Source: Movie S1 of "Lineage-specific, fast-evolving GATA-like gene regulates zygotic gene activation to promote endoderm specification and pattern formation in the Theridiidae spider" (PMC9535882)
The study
The authors use the common house spider, Parasteatoda tepidariorum. They compare gene activity in cells taken from different regions of early embryos, knock down candidate genes by injecting mothers with double-stranded RNA (parental RNAi), and film how the embryos develop.

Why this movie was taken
It is the reference description of normal early development. Two live sibling embryos are shown side by side; the left one is the wild-type embryo used for Fig. 1, and the right one is presumably also untreated. There is no fluorescent marker: these are colour-camera stereomicroscope images of whole, roughly spherical eggs, and the colours report no molecule. By the methods, eggs filmed from this early stage are kept in halocarbon oil, which clears the chorion. The printed clock gives time after egg laying (AEL), from 08 h 30 m to 51 h 40 m; the frame count fits one image every 10 min. Scale bar 100 µm.

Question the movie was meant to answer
How do the surface, cell arrangement and overall symmetry of a normal embryo change over this period, and when?

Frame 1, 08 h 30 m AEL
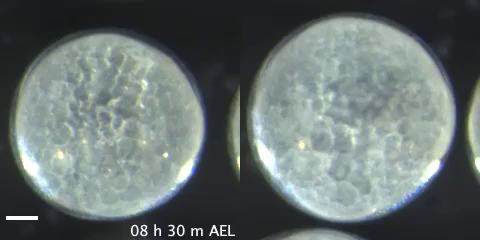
The system is a whole spider egg about 0.6 mm across: a large yolk mass, a small number of cleavage nuclei with their surrounding cytoplasm, and a thin vitelline membrane and chorion, which the oil makes transparent. In *Parasteatoda*, the first nuclei divide deep in the yolk, move outward and are partitioned into cells early, around the 16-nucleus stage, before forming a blastoderm at the surface. From other work, cells on one hemisphere then gather into a germ disc, whose centre becomes posterior. A cell cluster, the cumulus, forms there and migrates to the rim, carrying Dpp (BMP) signalling that sets the dorsal side, and the disc opens into a germ band. The movie should show when this nearly radial embryo becomes bilateral in normal siblings, as the reference for the RNAi embryos.

At 8.5 h both embryos are still yolk-dominated and probably in cleavage. Rounded yolk granules of varied size fill the surface, with pale seams between them that are probably thin cytoplasm or granule edges. I cannot identify a regular array of cells, a dense disc or a cumulus. The uneven, darker central texture differs between siblings, so it is not evidence of a body axis; any molecular polarity already present would be invisible without a marker.

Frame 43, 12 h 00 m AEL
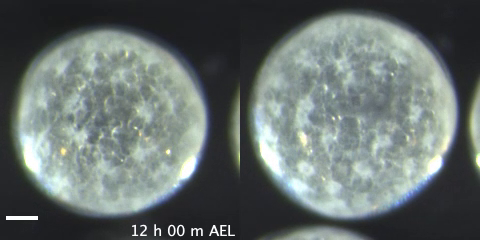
Cleavage nuclei are arriving at the egg surface, each in its own island of yolk-poor cytoplasm. A few faint, cloudy patches show by about 9 h 40 m. They become more numerous towards 10 h 50 m, and by 11 h 25 m both siblings carry discrete, star-shaped islands that persist at 12 h. The pale cytoplasm scatters light among the darker yolk granules, and its arms run between them. A few islands have a darker centre, probably the nucleus.

The gradual appearance fits an outward climb from the yolk, probably driven by astral microtubules, as in other yolky arthropod eggs. Division probably adds to the number, but I cannot follow one island splitting into two.

The islands are spaced apart with wide yolk between them. In other work, each is only the nucleus and nearby cytoplasm at the core of a much larger yolky cell, whose membrane lies some distance away and does not show in such images (PMC4982120). The gaps therefore do not tell whether the cell sheet is already continuous. No germ disc or axis is visible, and the siblings keep similar time.

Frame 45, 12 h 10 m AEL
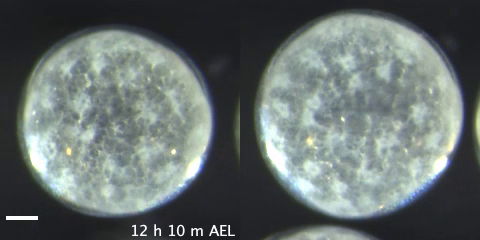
Both embryos remain at the stage of separate nucleus-centred islands at the yolk surface, with no clear developmental step in these ten minutes. The recognisable islands keep their places relative to one another in each sibling, including one with a darker, probably nuclear, centre, and I see no island splitting in two. They look paler and better defined at 12 h 10 m. However, both embryos shift together between 12 h 05 m and 12 h 10 m, so a stage or focus adjustment could explain the contrast as well as further cytoplasm reaching the surface.

The envelope now shows as a thin line separate from the embryo along part of the rim. That is probably the same refocusing and not a real contraction away from the membrane.

Wide yolk still lies between the islands. Because each island is only the core of a larger yolky cell, these gaps could be cell territory instead of bare yolk, so they do not settle whether the blastoderm has closed. Neither embryo has a germ disc or a visible axis.

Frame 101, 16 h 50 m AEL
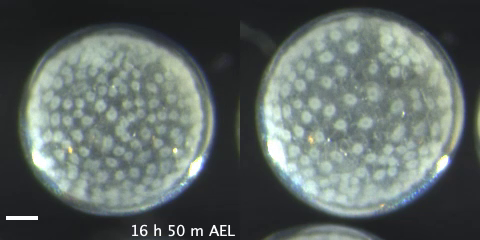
Both embryos are multiplying their surface cells by division and completing a blastoderm. From about 13 h 40 m several islands lengthen, some with a darker central bar, and close pairs appear from about 13 h 50 m; by 14 h 30 m there are many more islands, as expected from a fairly coordinated mitotic round. At 16 h 05 m stretched and round islands coexist, suggesting that later divisions are less synchronous. By 16 h 50 m the islands are far more numerous, smaller and rounder. Their star-like arms have largely gone, probably as cytoplasm gathers around each nucleus, and the yolk granules between them are less distinct.

The left embryo abruptly draws away from its envelope between about 14 h 15 m and 14 h 45 m, its surface islands crowding together as it does so; the right one follows less sharply. The gap persists, so it is a real contraction, with fluid entering the perivitelline space. In other work this contraction marks the end of blastoderm formation (PMC4982120).

The left embryo is now more evenly and densely populated. In the right, large, sparse islands lie beside crowded smaller ones, which could reflect uneven division or early regional differences. Neither shows a defined germ disc or body axis.

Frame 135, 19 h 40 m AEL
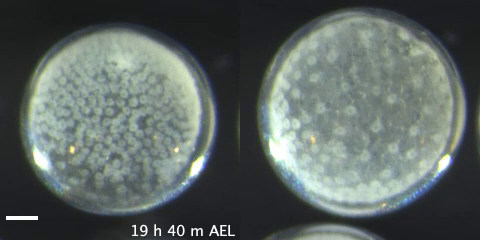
The blastoderm is becoming asymmetric as its cells gather into what is probably the future germ disc. In the left embryo, cells become smaller and more numerous, many with a darker centre that is probably the nucleus. From about 18 h 15 m they draw together by roughly 10% per hour and crowd toward one side, where they merge into a pale, nearly continuous sheet by 19 h 40 m, while the opposite margin thins and exposes yolk. A small dense patch also appears within this sheet, probably the start of the primary thickening at the future disc centre. In the right embryo, cells become fewer and fainter across the visible face from about 17 h 45 m and spread apart at a similar rate, but stay crowded around parts of the rim.

The simplest reading is one process seen from two sides: the left embryo shows much of its embryonic hemisphere, the right mostly its abembryonic one. The right embryo's unevenness is therefore more likely regional than faulty division.

Convergence on one face and spreading on the other match the condensation known from other work, in which disc cells narrow, abembryonic cells stretch and most cells divide once (PMC4982120). Flattening could also fade the right embryo's cells. No disc edge or cumulus is distinct, and bilateral symmetry is not yet visible.

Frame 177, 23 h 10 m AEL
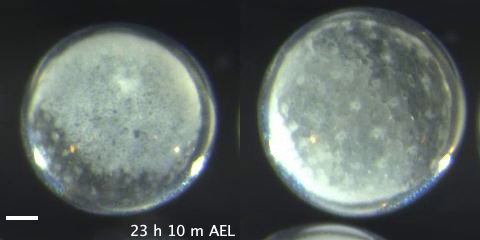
The left embryo is condensing its embryonic hemisphere into a germ disc. Its separate rounded cells pack together from 20 h 15 m, and by 22 h 00 m they form a nearly continuous sheet with only fine dark gaps. From 20 h 50 m the sheet gains a distinct edge against darker yolk with sparse cells. That edge changes little after 22 h 35 m, although cells within the disc go on drawing together by roughly 5% per hour. Tighter adhesion and narrower cell surfaces, with some division, would explain this.

The dense patch, probably the primary thickening where cells internalise at the disc centre, becomes more compact and lies about 70 µm further into view. The whole surface turns in that direction after about 22 h 40 m, so part of this shift is probably the egg turning. Ingression itself is not resolved.

The right embryo, still seen mainly abembryonically, keeps sparse cells while a dark sector with large, thin-edged polygonal or rounded outlines spreads inward from one rim. Its surface begins to turn slowly toward that same rim by about 23 h, so the sector advances against the turning and is a real clearing of the pale surface. The outlines are probably stretched abembryonic cells. Neither embryo is visibly bilateral yet.

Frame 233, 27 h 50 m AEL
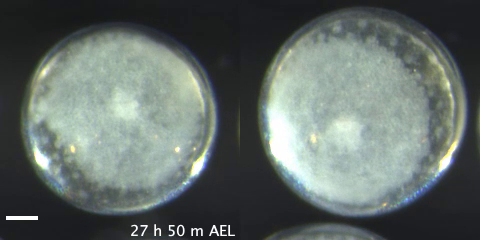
Both embryos now have a compact germ disc, and the right one has turned inside its envelope to bring that disc into view. By 24 h 45 m its hazy abembryonic surface has cleared to dark yolk with sparse cells against a sharp, scalloped disc edge. The edge then sweeps across the face, and a dense central patch appears behind it. Turning is gentle at first, about 10° per hour near 23 h 45 m, then fastest between about 24 h 15 m and 26 h 15 m, mostly 20–30° per hour, before slowing; in all the egg turns by roughly 70–80°. Disc cells and the sparse abembryonic cells travel at the same angular rate, as in rotation and unlike disc spreading or cumulus migration. Fluid in the perivitelline space would let the egg turn, perhaps because the yolky side is heavier.

The left embryo turns more gently, by a few degrees per hour until about 26 h, carrying its patch toward the centre of view as sparse cells appear at the opposite rim.

The patches are probably the primary thickening or early cumulus. Finer disc texture suggests tighter packing, possibly with division. Each embryo still looks roughly radial, with no clear patch migration or disc opening.

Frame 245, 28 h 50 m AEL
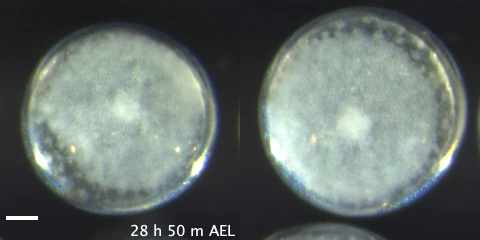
Both embryos remain at the germ-disc stage, and the central cell cluster in the right one is consolidating, probably from primary thickening into cumulus. Its patch starts irregular, with a hazy extension on one side, and by 28 h 50 m is rounder, brighter and more sharply bounded. Internalised cells adhering more tightly beneath the surface sheet would give this dense, light-scattering mass, although turning toward the viewer could also sharpen it. The left patch stays irregular and nearly fixed within its disc.

The right patch moves by roughly 30 µm, but the disc edge beyond it advances the same way and the sparse-cell yolk zone narrows against the rim. This is best read as slow residual turning of the egg, with some disc spreading possible, and not yet as cumulus migration. In other work, migration would carry the cluster toward the disc rim, closing the gap between them; here that gap barely changes. Both embryos therefore still look essentially radial, with no disc opening.

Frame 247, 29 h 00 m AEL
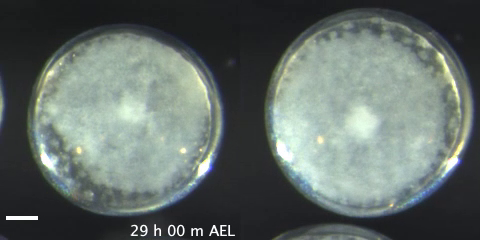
Both embryos hold at the germ-disc stage, with no visible developmental step in these ten minutes. Both eggs shift together by about 20 µm at 28 h 55 m and then hold their place, so that displacement belongs to the stage. Once it is discounted, the left embryo's central cluster stays put within its disc. The right one moves only about 10 µm, in the same direction as before, probably the tail of the slow turning described earlier.

The right cluster remains compact, bright and rounded, so its consolidation persists, which suits a cell mass held together beneath the surface sheet. The left cluster is still more irregular. Scalloped disc margins and rounded cells over the neighbouring yolk look crisper, but a focus change accompanying the shift could account for that.

Neither cluster has clearly approached its disc rim, and neither disc has opened. Any dorsal signalling already under way would be invisible here, so by form both embryos remain roughly radial.

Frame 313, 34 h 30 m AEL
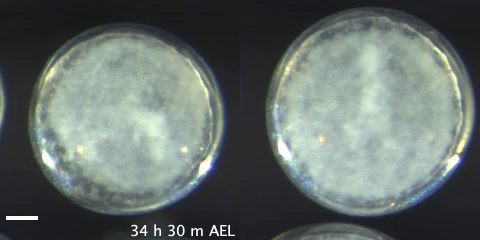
The cumulus is migrating in both embryos, breaking the disc's visible radial symmetry. Its cells start to stretch out from the disc centre around 30 h 50 m, and by 31 h 45 m each cluster is clearly elongated along one radius. In the right embryo the front advances about 200 µm, fastest from about 30 h 50 m to 32 h 40 m. By 33 h 35 m a rounded leading cluster is joined to the centre by a paler trail. The siblings' clusters head in different directions and the front closes on the disc rim, so this is migration, not stage drift or turning.

In other work, these mesenchymal cells crawl beneath the epithelium, need Hedgehog signalling to migrate, and induce dorsal fate through Dpp. The trail is probably lagging cumulus cells and internalised central cells.

Yolk margins narrow on several sides, so the discs are probably spreading too. By 34 h 30 m both clusters fade, through loosening or sinking deeper, and darker, perhaps thinner, areas flank the streak. I see no definite disc opening yet.

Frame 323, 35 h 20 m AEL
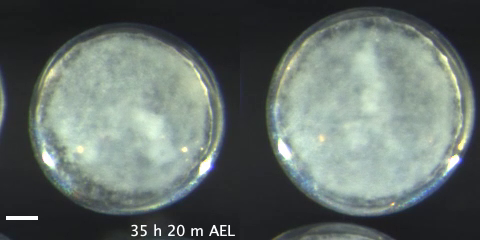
Cumulus cells are slowing short of the disc rim. In the right embryo, the leading cluster broadens from about 60 to 85 µm by 34 h 55 m and extends a tapered tip a few tens of µm farther. It gains little afterwards, while the inner end of its trail stays near the disc centre. This fits leading cells slowing and spreading beneath the epithelium as followers fill the gap behind them, making a more continuous streak. In the left embryo a smaller, fainter lobe lies on the rim side of a larger mass that keeps its place near the disc centre, so the elongated outline probably combines leading cumulus cells with cells that stay behind.

The right cluster keeps its contrast as it broadens, so the fading I reported at 34 h 30 m was not steady dispersal and may reflect changing depth.

Darker sheet persists beside the streak, and fine transverse dark lines appear near its base. These may be stretched cells or a shallow fold, perhaps early remodelling. In other work, Dpp from the cumulus precedes dorsal disc opening, but no clear opening shows yet: the axis is visible while the disc remains largely closed.

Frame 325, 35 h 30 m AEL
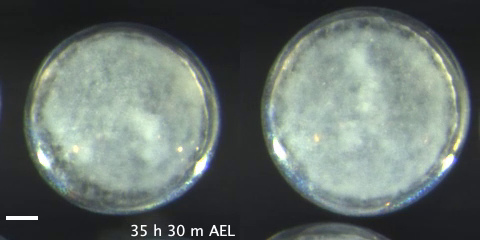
Both embryos hold with the cumulus short of the disc rim, and no new developmental step shows in these ten minutes. Both eggs shift together by about 15 µm between 35 h 25 m and 35 h 30 m, so that movement belongs to the stage. Once it is discounted, the right embryo's leading cluster keeps its place, its centre roughly 90 µm inside the rim as seen from above, and its trail still reaches back towards the disc centre. The left embryo keeps its separate heading, with a faint outer lobe beyond its larger central mass. This fits the slowing I described; whether the mesenchymal cells have stopped or only paused cannot be told here.

The streak looks softer and more broken in the right embryo, but this arrives with the shift, so a focus change could explain it as well as cells loosening. The fine transverse lines near its base are also much less distinct, which weakens my suggestion of a fold or early remodelling. Darker sheet still flanks the streak, but neither disc has clearly opened; any response of the overlying epithelium to Dpp would be invisible here.

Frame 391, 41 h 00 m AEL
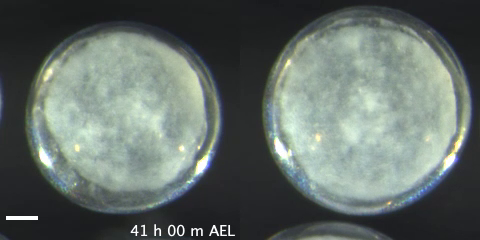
Cumulus cells finish their journey to the disc rim in both embryos, leaving other internalised cells at the centre. In the right embryo the leading cluster holds until about 36 h 25 m, then advances roughly 60 µm to the rim by 38 h 15 m. It stays there as a distinct pale patch until 41 h, drifting some tens of µm along the rim, while its trail fragments into irregular central patches. In the left, a rounded cluster pulls away from a larger, nearly stationary central mass, advancing about 75 µm to the rim mainly between 36 h 25 m and 38 h 30 m. Both siblings therefore pause and resume at similar times, perhaps reflecting shared developmental timing.

Another spider, *Cupiennius*, also splits its central thickening into a migrating cumulus and a stationary remainder (PMC3141654). In other work, the arriving cumulus induces the dorsal field at the rim, and its cells later disperse (PMC9574639); dispersal is not clear here.

The scalloped yolk margins give way to smoother, paler edges, so the disc epithelium has probably spread past the visible equator. Darker sectors near the arrival side may be thinning epithelium preparing to open, but neither disc has clearly opened.

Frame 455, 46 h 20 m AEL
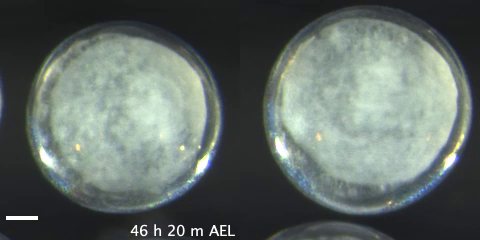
The germ disc is probably opening into a germ band, most clearly in the right embryo. A darker, granular sector where the cumulus arrived clears and broadens, mainly between 41 h 55 m and 43 h 40 m. In other work, disc cells at the arrival point enlarge and flatten into the dorsal field (PMC9574639). The pale rim cluster persists, ending about 60 µm farther along the rim at one flank of this sector; it may be remaining cumulus cells or rim tissue displaced by the opening.

The right embryo's scattered central patches merge by 43 h 40 m into an elongated mass, probably the forming caudal region with internalised cells. It then shifts about 80 µm toward the thinning sector. The opposite pale margin, presumably anterior, withdraws the same way from about 41 h 45 m, by some 50 µm in all, exposing a dim, streaked zone. Shared direction suggests that turning contributes, but after about 44 h the mass travels roughly twice as far as the margin, so the tissue between them probably lengthens too.

A dark transverse band strengthens between the mass and that margin by 46 h 20 m, perhaps early segmental patterning or a shallow fold. The left embryo changes less: its central cells regroup into a broad patch nearer one side, without a clear opening.

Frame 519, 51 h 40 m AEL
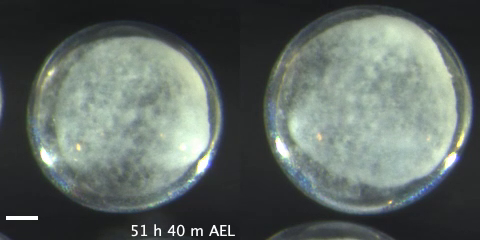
Both embryos are now remodelling from disc to germ band, most clearly in the left sibling. Its broad patch of cells compacts by 48 h 05 m and moves about 100 µm as seen from above between 46 h 20 m and 51 h 40 m, nearer 150 µm along the curved surface. It reaches the rim by about 50 h 45 m as a dense, sharp-edged mass, probably the forming caudal lobe. Beside it, the pale sheet gives way to dark, granular yolk, mainly after 49 h 55 m. This fits dorsal epithelium thinning while embryonic cells gather away from it, so the left disc now appears to be opening too.

In the right embryo, the central mass moves about 125 µm, to the rim by about 50 h, while the opposite, presumably anterior margin roughly holds after about 48 h. Turning alone therefore explains this less well than the earlier joint shift; band extension probably contributes.

The right embryo's transverse band dissolves into mottling by 49 h, weakening my segmental or fold reading. In other work, later segments arise from the caudal region; none is resolved here. Form now shows a body axis, but the oblique views do not display mirror-matched halves.

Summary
A large yolky egg builds a surface cell sheet, condenses it into a radial germ disc, and then breaks that symmetry with a migrating cell cluster. Both embryos are yolk-dominated at 08 h 30 m. Nuclei in cytoplasmic islands reach the surface by about 12 h and multiply in rounds of division, clearest around 13 h 45 m–16 h 50 m; the left embryo contracts abruptly from its envelope near 14 h 30 m. Cells then converge on one hemisphere and spread apart on the other, forming a compact disc by about 22 h (left embryo); the right disc turns into view by 26–28 h. A dense central cluster, probably primary thickening then cumulus, leaves the centre from about 30 h 50 m, pauses short of the rim at about 34 h 30 m–36 h 25 m, and reaches it by about 38 h. In other work, its Dpp signal specifies dorsal fate; this movie cannot show signalling. From about 42 h (right) and 50 h (left), one sector thins over yolk while a dense mass, probably the caudal lobe, shifts to the rim. This suggests the disc opening into a germ band.

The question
The movie answers partly. The surface changes clearly from yolk, to spaced islands (12 h), to crowded rounded cells on one hemisphere (19 h 40 m), to a continuous disc with a central cluster (28 h 50 m). Visible radial symmetry breaks between about 30 h 50 m and 33 h 35 m, when each cluster elongates along one radius; the right embryo at 35 h 30 m still shows that streak. The shift toward a germ band is less clear: 51 h 40 m shows a dense mass at one edge and exposed yolk, but oblique views, egg turning and missing markers leave the opening's onset, mirror symmetry and segments unresolved.

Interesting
1. The central cells split: one cluster migrates while others stay at the centre (34–41 h), clearest in the left embryo, as known in another spider, *Cupiennius* (PMC3141654). The two groups may differ in adhesion or Hedgehog response; in *patched* RNAi embryos the cumulus does not migrate (PMC5574703). Fairly sure of the split, unsure of cause. Single-cell lineage labelling, with and without *patched* RNAi, would test this.

2. The right embryo turns inside its envelope by roughly 70–80°, fastest at about 24 h 15 m–26 h 15 m, long after a fluid gap opens near 14 h 30 m. Disc and abembryonic cells move at one angular rate, and two *gfp* RNAi control embryos in the study's Movie S2 also turn as their discs form. Yolk-heavy cells might sink. Confident of turning, unsure of cause. Filming eggs in different orientations, with surface beads tracked, would test gravity.

3. The siblings' cumuli head in different directions, so a shared external cue looks unlikely; direction could arise by chance, as a proposed stochastic model holds (PMC7082966), or from earlier internal asymmetry. Low confidence, with two embryos and unknown disc orientations. Mapping headings in many embryos against early lineage marks, or displacing the cumulus, would test this.

